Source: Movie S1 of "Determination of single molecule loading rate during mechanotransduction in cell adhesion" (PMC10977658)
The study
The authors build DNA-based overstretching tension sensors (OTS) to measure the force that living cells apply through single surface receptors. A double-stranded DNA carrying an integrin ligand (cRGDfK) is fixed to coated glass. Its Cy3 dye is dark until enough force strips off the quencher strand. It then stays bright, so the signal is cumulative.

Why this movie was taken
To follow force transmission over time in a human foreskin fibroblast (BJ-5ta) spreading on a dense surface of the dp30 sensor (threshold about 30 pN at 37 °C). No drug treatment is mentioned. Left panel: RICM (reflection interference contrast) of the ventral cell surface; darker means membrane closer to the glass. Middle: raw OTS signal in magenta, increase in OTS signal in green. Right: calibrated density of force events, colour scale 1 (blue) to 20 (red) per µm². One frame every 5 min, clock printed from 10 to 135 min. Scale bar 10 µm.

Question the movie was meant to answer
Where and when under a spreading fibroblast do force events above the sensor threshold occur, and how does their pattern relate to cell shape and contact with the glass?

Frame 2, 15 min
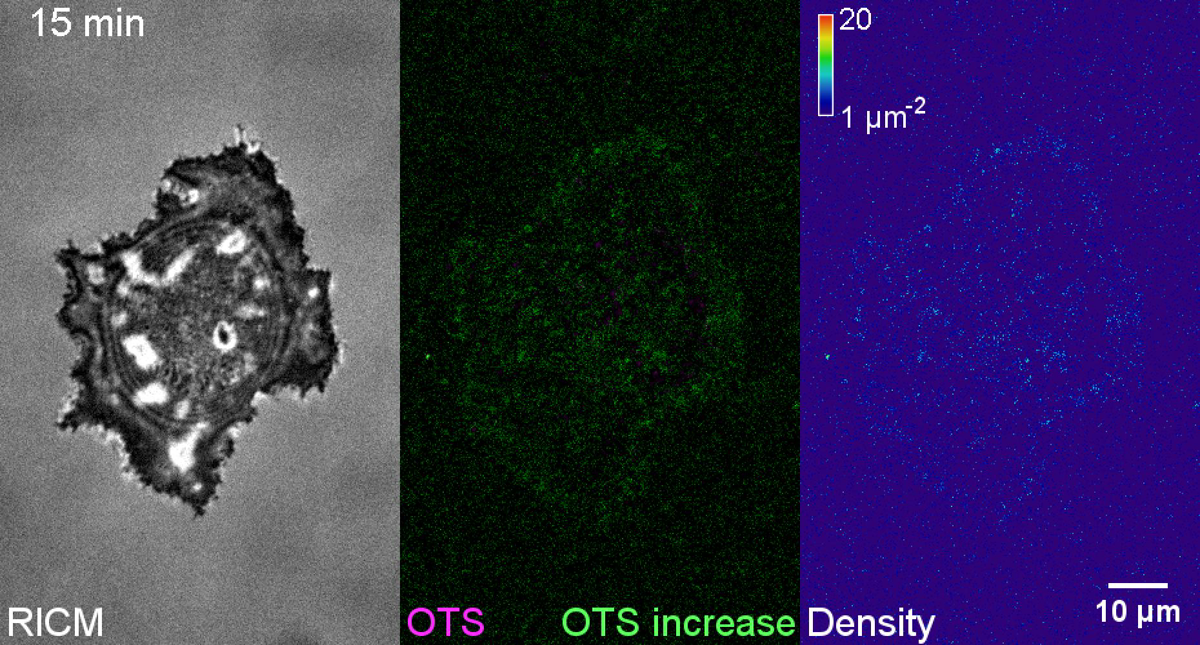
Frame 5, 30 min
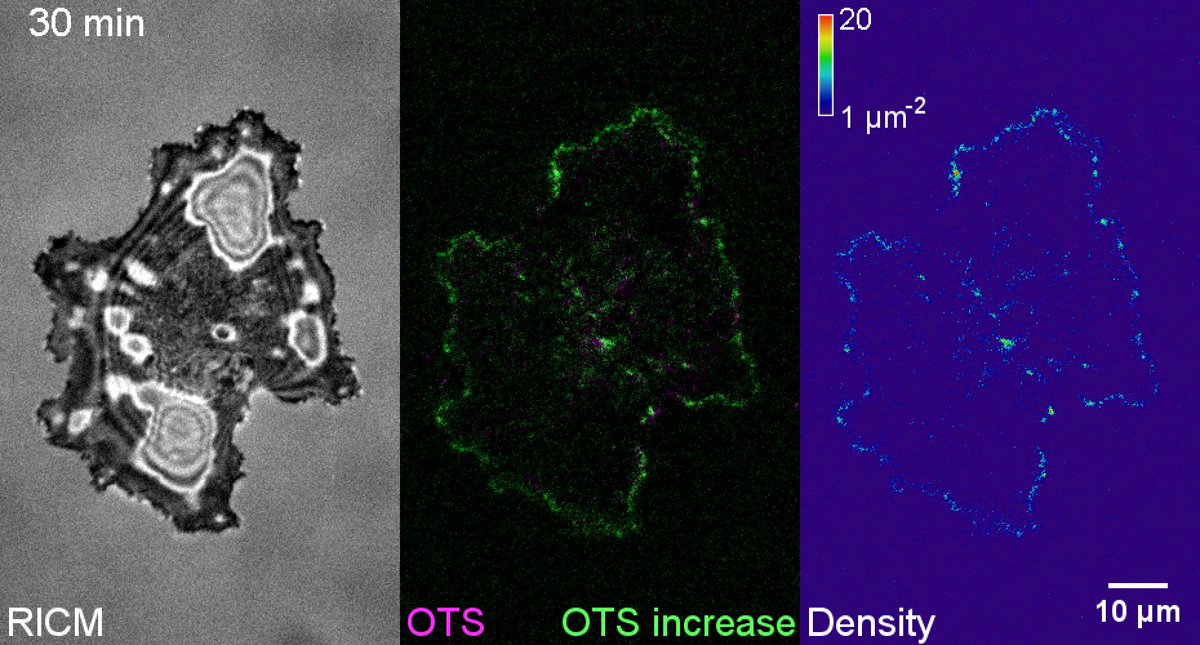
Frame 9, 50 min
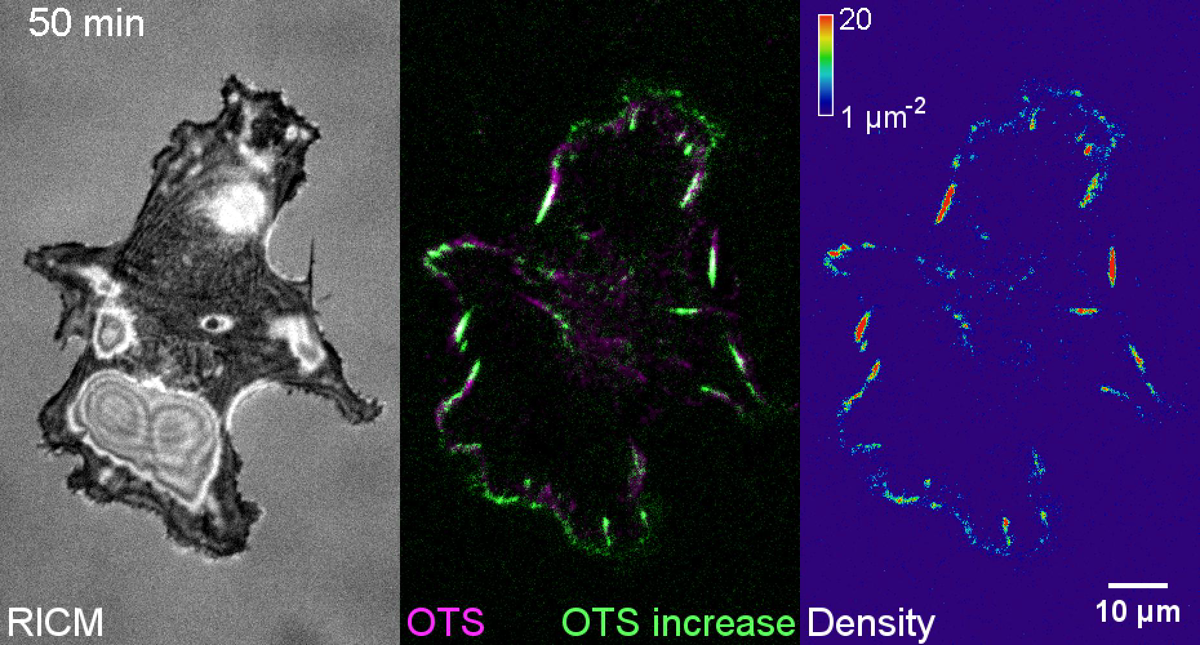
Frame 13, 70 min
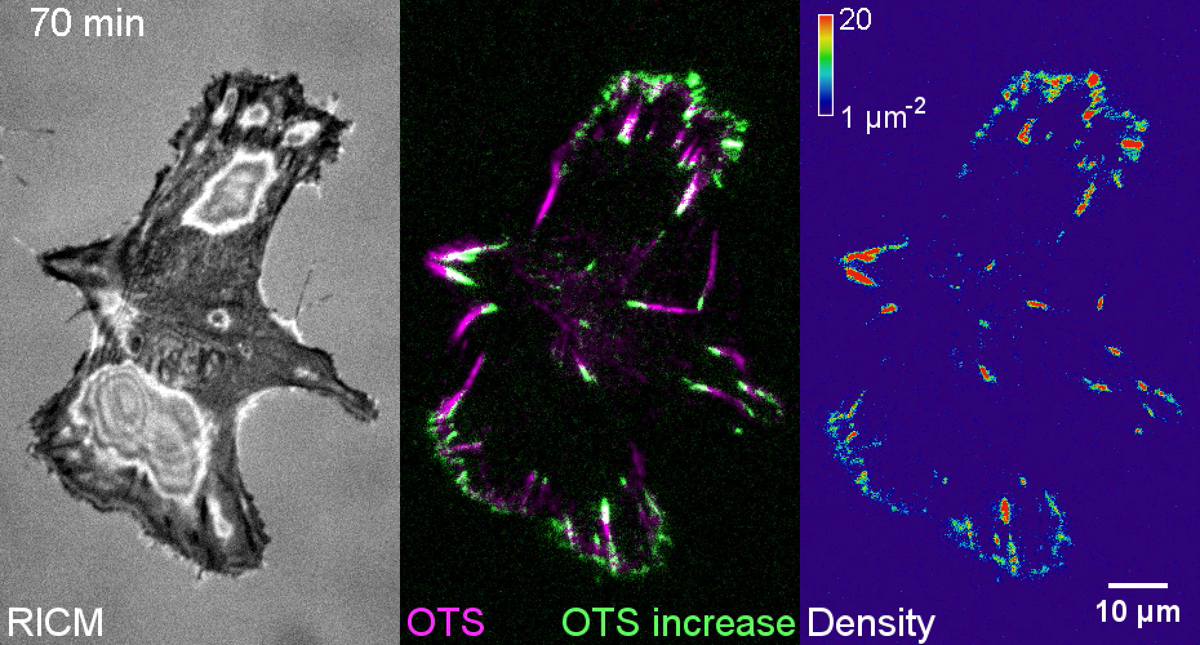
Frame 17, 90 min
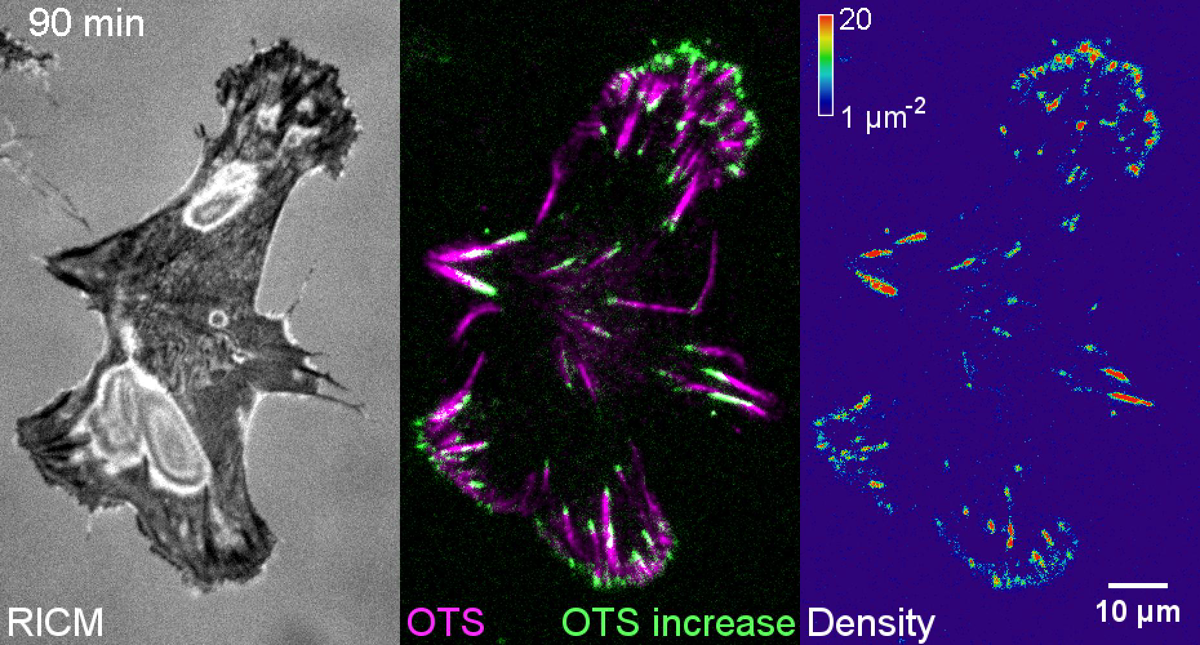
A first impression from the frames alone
Delay between close contact and strong pulling shortens from at least about 15 min to within one frame. Frames show: the edge is in close contact at 10 min, but the first secure outline of events above about 30 pN comes at 25 min. At 100-105 min the lower front extends along a thin process and a force cluster appears at the new point within about one 5 min interval. Inference: the contractile and clutch machinery may be primed later, so new integrin bonds are loaded to high force almost at once. Different edges are compared, and early events may fall below detection, so this is suggestive only.

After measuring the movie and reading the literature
Force rim brightens; shorter delay is not shown
In this one spreading fibroblast a faint force rim already follows the advancing edge by 15 minutes and grows stronger later, and that growth alone is enough to make the first visible pulling seem to come sooner after contact.

First, what cannot be tested: there is one fibroblast, one frame per 5 min and no myosin or paxillin channel, so the cause of any change and lags below 5 min are out of reach.

When a fibroblast spreads, its edge moves onto fresh sensors, so 'contact to force' must be asked of each patch of ground. The first reader compared contact at 10 min with a force outline at 25 min, but the cell had grown 1.84-fold. Ground under the 10 min edge stayed dim through 45 min, though it brightened late, at 110-135 min.

The early edge is not silent. At 15 and 20 min a faint ring follows the current outline, stronger than in up to 300 shifted outlines. It is hard to see because the 15 min frame is noisy and the 20 min frame clipped. The 15 min ring is blurred and lies slightly outside the RICM outline, a weakness.

At 25 min most newly covered ground (0.58-0.63) already fires in the same frame; by 100-110 min nearly all does (0.90-0.98). At 15 min only 3% does, which by itself favours a delay. I therefore dimmed 11 late frames to the early mean and added early noise. They gave 0.55 against 0.57 observed at 25 min, and 0.003 against 0.007 at 15 min; at 30 and 40 min the real cell did slightly better than the dimmed frames. Lower signal alone is sufficient; a change of lag is not needed, though not excluded.

Noise is not the whole reason: a late-strength rim would survive the 15 min noise. Early force signal is truly low, and rises from 24 units at 25 min to 91 at 100 min in ground covered by similar advances; summed across the edge it peaks near 70 min and then falls. The 105 min cluster is real, but a thin process was already below that front at 100 min.

The other movies cannot test this: S2 starts after spreading, and S3 shows a monocyte with another integrin, where marked spots appear about a minute after landing. Fig. S4's second fibroblast shows edge force only from about 45-50 min, which fits low early force but could also be read as delay. Fig. S3C shows far more events at 2 h than at 1 h.

The real part is in print: same cells and ligand, sparse leading-edge rupture early and frequent after 25 min, with bulk traction rising five-fold near 20 min in fibroblasts. Contractile priming remains inference.

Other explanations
1) True shortening of contact-to-force lag by priming (about 5%). For: same-frame fraction rises 0.6 to above 0.9; in fig. S4 a second fibroblast protrudes at 30-40 min but shows edge force only from about 45-50 min (display scaling unknown). Against: dimming test; majority response within one frame by 25 min.
2) Edge speed/dwell (about 8% as main cause): the edge advances 2.6 µm per 5 min at 15 min, 0.65 at 25, 0.2 at 100, so early ground spends less time at the active rim. Matched new ground still brightens, but matching is coarse.
3) Imaging artefact only (<5%): frames 2-3 are compromised, but the rise from 25 to 70 min occurs with background steady at about 6-7 (the 55 min value is spoiled by mask loss).
4) Sensor depletion or saturation: would lower late signal; at most 2.3% of ring pixels saturate. It could contribute to the decline after 70 min, untested.

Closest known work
Nearest: PMC9719539 (opened): same BJ-5ta cells and RGD ligand, quenched 54 pN TGT, 1 min frames. Early low-frequency rupture near the leading edge, frequent after 25 min, and rate (averaged over multiple cells) higher later. Differs in threshold and in not analysing lag. What is left as new here: only the dp30 threshold and the dimming test, no new biology.
PMC5109487 (opened): CHO-K1, >54 pN tension at 10 min, peripheral until 1 h; other cell type, endpoint images.
PMC2581916 (opened): spreading fibroblasts, low traction in the middle phase and 5-fold rise at about 20 min; bulk traction.
PMC11345772 (keyword passages only): two-step loading-rate probe; returned passages give no lag by spreading time.
PMC4209443: tried, not in the open collection.

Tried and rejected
Per-pixel first-event lag by cohort: 20 min value invalid (clipping makes the threshold zero) and masks drop out at bright RICM holes. Raw-channel persistence of the 15 min ring: weak (1.4, 2.7, 4.8 units at 15, 20, 25 min), not decisive. S3 spot fractions: confounded by the neighbouring cell and drawn circles. Registration: best shift 1-4 px, largest at 15 min. My first wording that the 10 min edge 'never' lights up was too strong: it reaches 10-21 units late.

